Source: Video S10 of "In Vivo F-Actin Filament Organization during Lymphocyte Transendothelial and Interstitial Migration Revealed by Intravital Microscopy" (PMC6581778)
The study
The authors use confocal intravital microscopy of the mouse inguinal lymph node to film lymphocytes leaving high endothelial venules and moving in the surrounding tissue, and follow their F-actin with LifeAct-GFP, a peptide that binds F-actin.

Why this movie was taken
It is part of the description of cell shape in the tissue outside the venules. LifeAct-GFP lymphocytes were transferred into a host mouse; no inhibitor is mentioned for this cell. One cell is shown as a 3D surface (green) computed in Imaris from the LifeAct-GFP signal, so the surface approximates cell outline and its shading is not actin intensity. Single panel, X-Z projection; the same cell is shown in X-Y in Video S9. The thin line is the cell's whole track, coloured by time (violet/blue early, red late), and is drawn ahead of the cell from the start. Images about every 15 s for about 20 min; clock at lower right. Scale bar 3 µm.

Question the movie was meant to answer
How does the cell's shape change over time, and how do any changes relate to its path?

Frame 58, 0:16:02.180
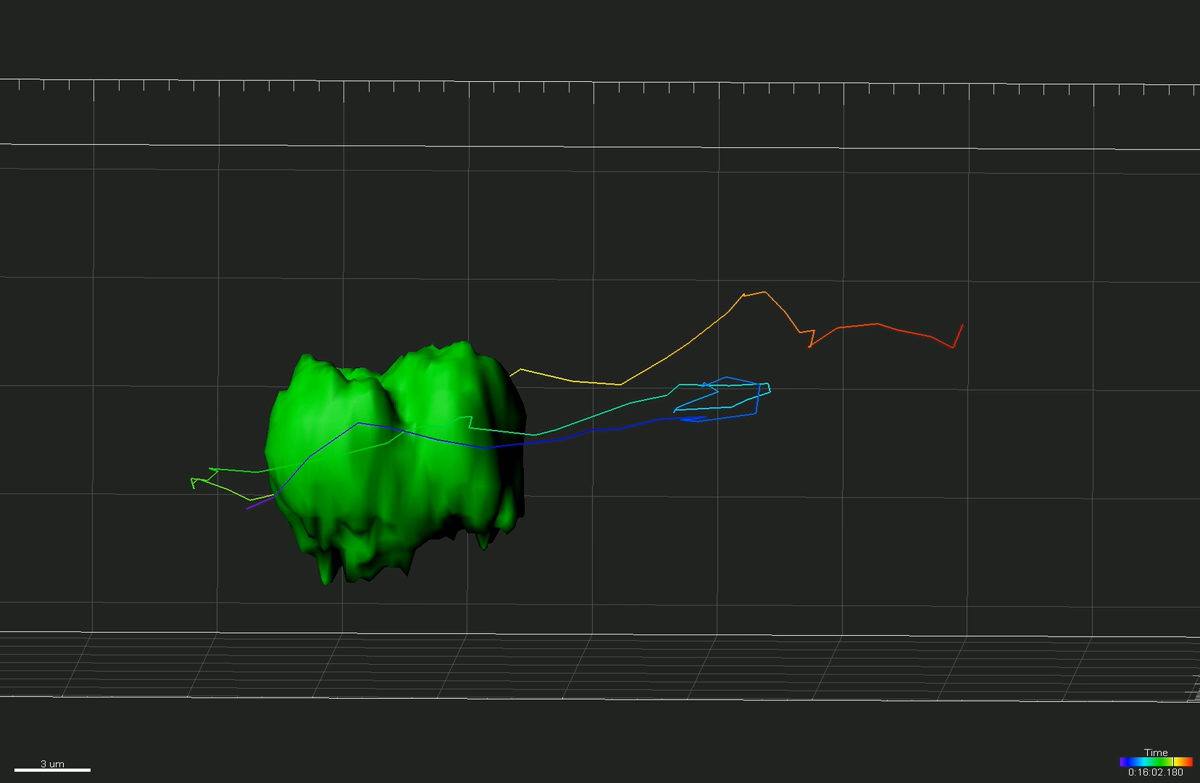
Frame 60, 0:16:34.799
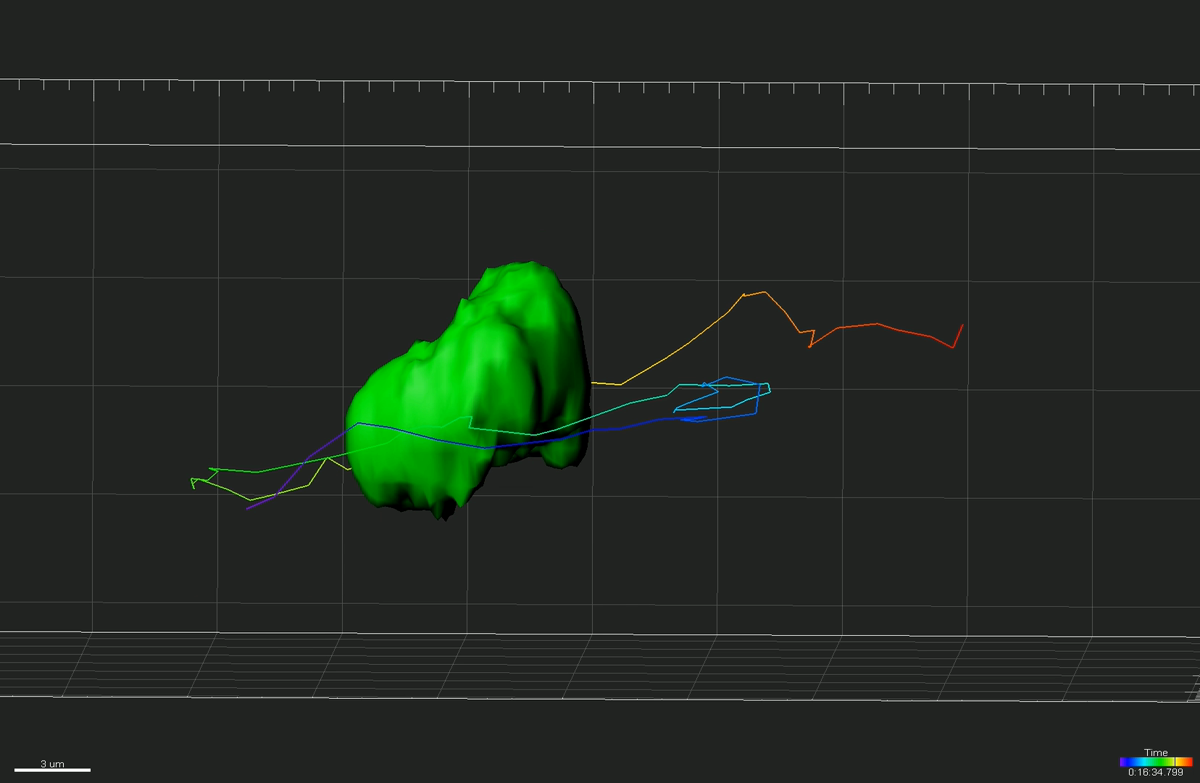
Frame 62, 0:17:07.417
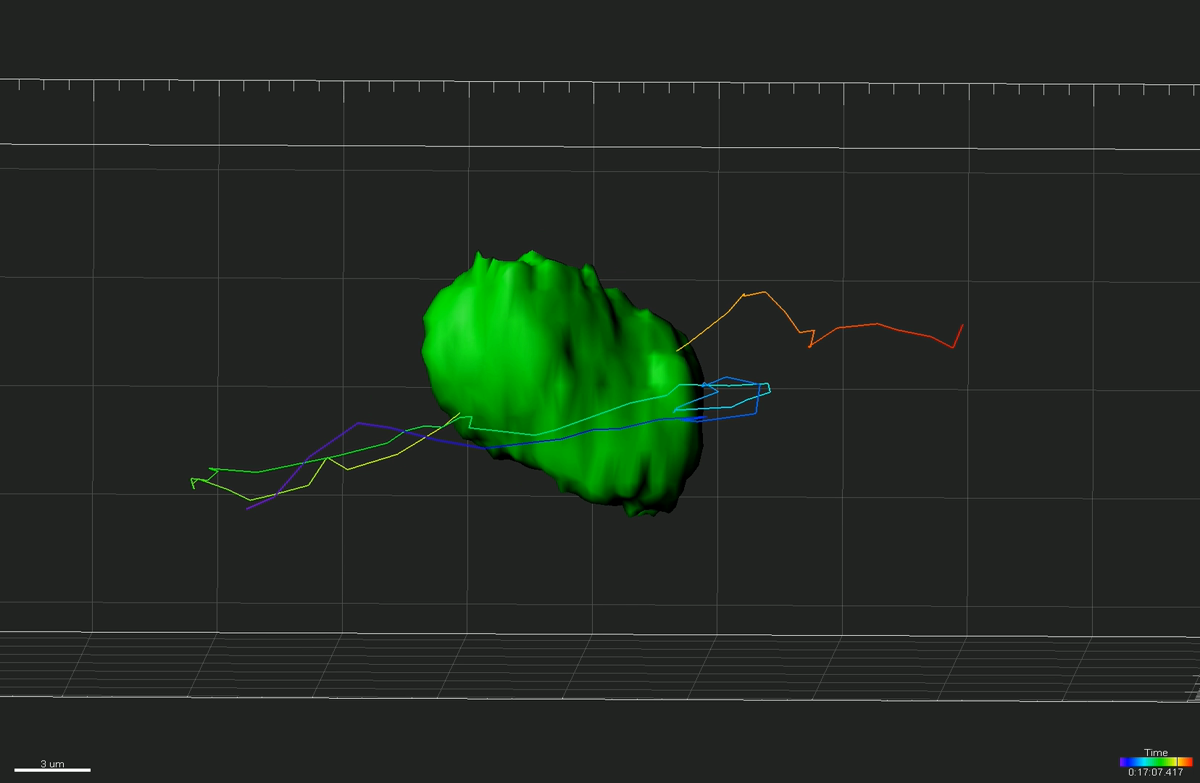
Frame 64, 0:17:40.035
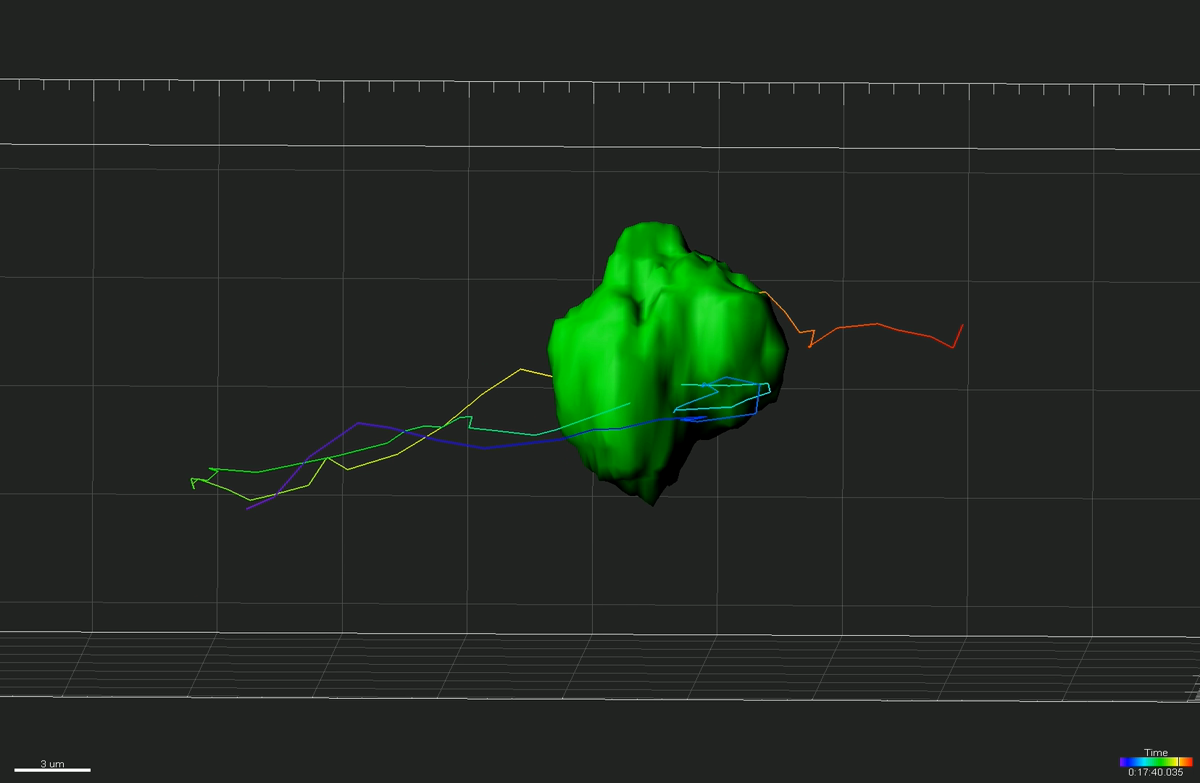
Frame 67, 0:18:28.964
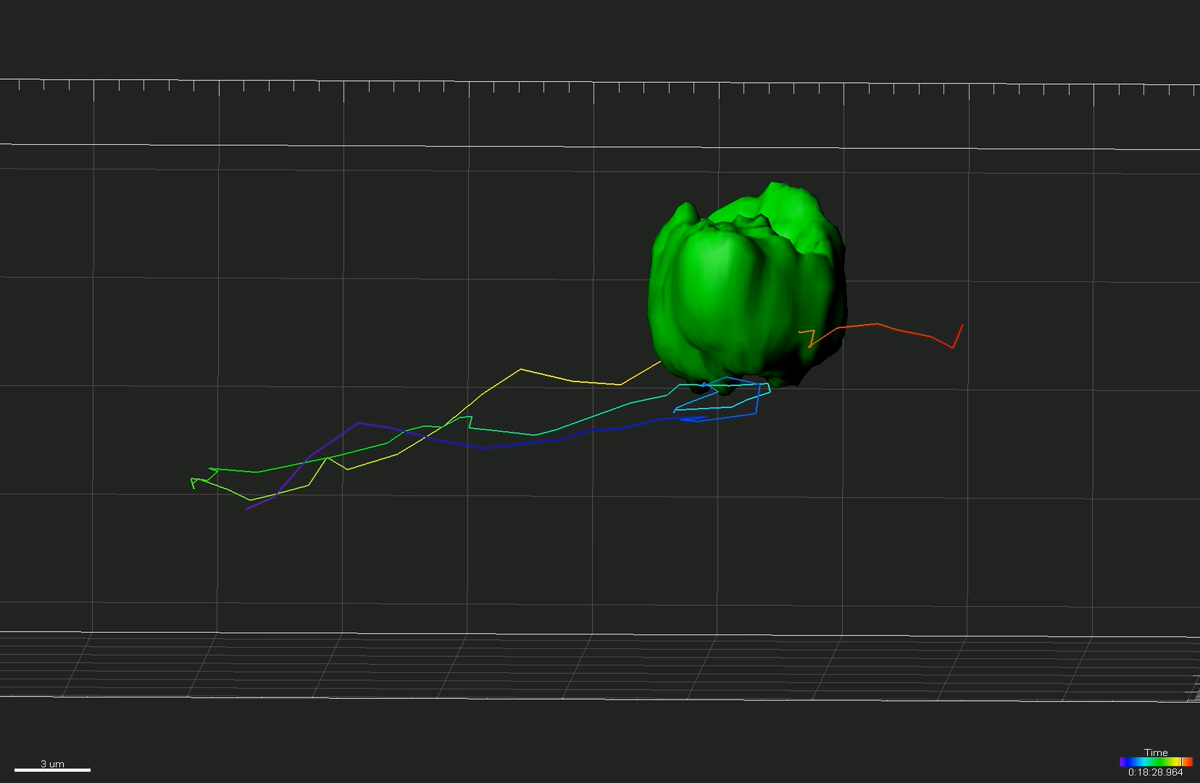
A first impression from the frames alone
A deep-side foot stays fixed in the tissue while the cell body passes over it. The lowest point of the cell forms at about frames 61-62 and stays within roughly 0.5 µm of the same place along the path through frame 65, judged against the grid. Over frames 62-65 the rear advances about 6 µm and the front about 4 µm, so the foot passes from leading to trailing half before it shortens. A shorter version occurs in frames 32-33, where a deep finger holds its place while the rear jumps almost 4 µm. A lobe carried passively by the cell should move with it. A fixed foot suggests a local anchor or a protrusion wedged in a gap that the cell braces against. This would differ from simple front-push, rear-pull crawling. The holding mechanism is a guess.

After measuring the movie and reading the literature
A lymphocyte bulge stays put while cell passes
In one filmed immune cell, one bulge on the underside stayed at nearly the same point along the path for about 50 seconds while the cell's centre moved 4.5 µm past it, which is how crawling amoeboid cells are already known to move; nothing in the movie tests whether the bulge grips anything.

What cannot be tested comes first. Whether this lobe is anchored, wedged or braced needs raw stacks, labelled stroma or integrin, and LFA-1 blockade. The movie has none of these, and the chance tests on the event itself are not significant. What follows is kinematics, from one event in one cell.

As the lymphocyte makes its last run outward, a blunt lobe hangs from the lower face of its rendered surface. From frame 62 to 65, about 50 seconds, the tip stays within 0.65 µm along the path while the centroid moves 4.5 µm, the rear 6.5 µm and the front 3.9 µm (0.59-1.15 µm under other tip definitions). It passes from the leading to the trailing half, as the first reader said.

Three parts fail. Frame 61's low point is 2.6 µm behind. The lobe is not fixed in three dimensions: it shortens by about 2.4 µm by frame 65, and seen from above the cell widens sideways by about 1.8 µm at frame 63 and draws back. The frame 32-33 example joins two differently shaped tips across one interval. Random tip placement gives a four-frame pause in 5-9% of trials, before allowing for choice by eye; shorter pauses are at chance.

A broader test is clearer. Viewed from above, bumps on this cell's sides match better in tissue position than in cell position in 50 of 60 moving intervals; in the depth view, 35 of 48. The effect remains without frames 60-67 and vanishes for unrelated shapes, and a synthetic carried shape gives the opposite result. A second cell, in 15 of 22 intervals, leans the same way but does not exclude zero. So bumps hold their place in one of two cells tested, and the foot is probably one example.

This is expected of amoeboid crawling rather than different from it. Side bumps stationary on the surface are reported in Dictyostelium, footholds in leukocytes in matrix, and rearward surface motion with likely anchoring lateral protrusions in T cells in 3D matrix. Only the setting, a lymph node in a living mouse, is left as new.

The surface is computed from LifeAct signal with coarse depth sampling, and its deep edge carries vertical teeth. The source paper describes broad pseudopods and shape change in a low-adhesive tissue, but the text and figures read do not track a tip in tissue coordinates.

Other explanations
(a) Chance handover between different low points on a ragged deep edge, about 20%. For: the Y identity gap at 62-63, the failed link at 61, permutation 5-9% after choice by eye, 3-frame pauses at chance. Against: a visible tapered ridge in frames 63 and 64, four frames agreeing within 0.65 µm.
(b) Specific anchor, by integrin or wedging, used as a brace, about 10%. For: T cells in lymph node can use LFA-1/ICAM-1 transient anchorage and footholds are described. Against: no stroma, integrin or force signal; not needed to explain a stationary bump. The foot's 2.4 µm shortening while the body rises fits release or simple retraction equally.
(c) Surface/axial artefact, about 5%. For: voxel about 0.7 µm in Z, sections about 1 µm, vertical teeth along the deep edge, and S10 projected area falling from 52,847 to 33,124 px over frames 62-66 while S9 area stays about 23,000-27,000. Against: this distorts depth more than X, where voxels are 0.25 µm. A fixed neighbour is not visible there before frame 61 or after 66, but the raw signal is not available.
Tissue drift would move the whole cell, not hold one tip; the rise of the whole cell in frames 65-67 cannot be separated from drift.

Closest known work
NEAREST, PMC3305346 (opened): in Dictyostelium, edge bumps start near the front, pass rearward relative to the cell and are stationary relative to the surface, with enhanced contact. Same kinematics; differs in organism, flat surface and measured contact.
PMC9090490 (opened): T cells in 3D matrix; front-widening with uropod retraction, then rearward surface motion and forward extension; lateral protrusions likely an anchor. Nearest in cell type and 3D; in vitro.
PMC2276041 (opened): T-cell review; cites neutrophil lateral protrusions as 'footholds' and constriction rings in narrow pores, and movement by shape change without specific adhesion.
PMC4865483 (opened): review proposing scattered anchorage spots for T cells in lymph node; no protrusion tracking in passages read.
PMC12307229 (opened): central F-actin pushes outward against confinement; not a fixed foot.
PMC5614560 (opened): neutrophil-like pseudopods in 3D; no fixed foot in passages read.
LEFT AS NEW: only the setting, one transferred lymphocyte in an intact mouse lymph node; no new mechanism.

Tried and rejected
First segmentation missed unlit surface and was replaced. The link to frame 61 was rejected. Frames 32-33 were rejected as firm support. Three-frame pauses were rejected as evidence because shuffled tips give them as often. S9 mapping matched the foot to a shaded lobe in frame 63 but could not fix its Y in frame 62. S11 was not counted as a repeat. Threshold change and neighbour overlap could not be tested from a rendered surface. Searches found no paper tracking a fixed lymphocyte foot in vivo, but cover only open titles and abstracts. Reversat 2020 was seen only in a reference list and not opened.

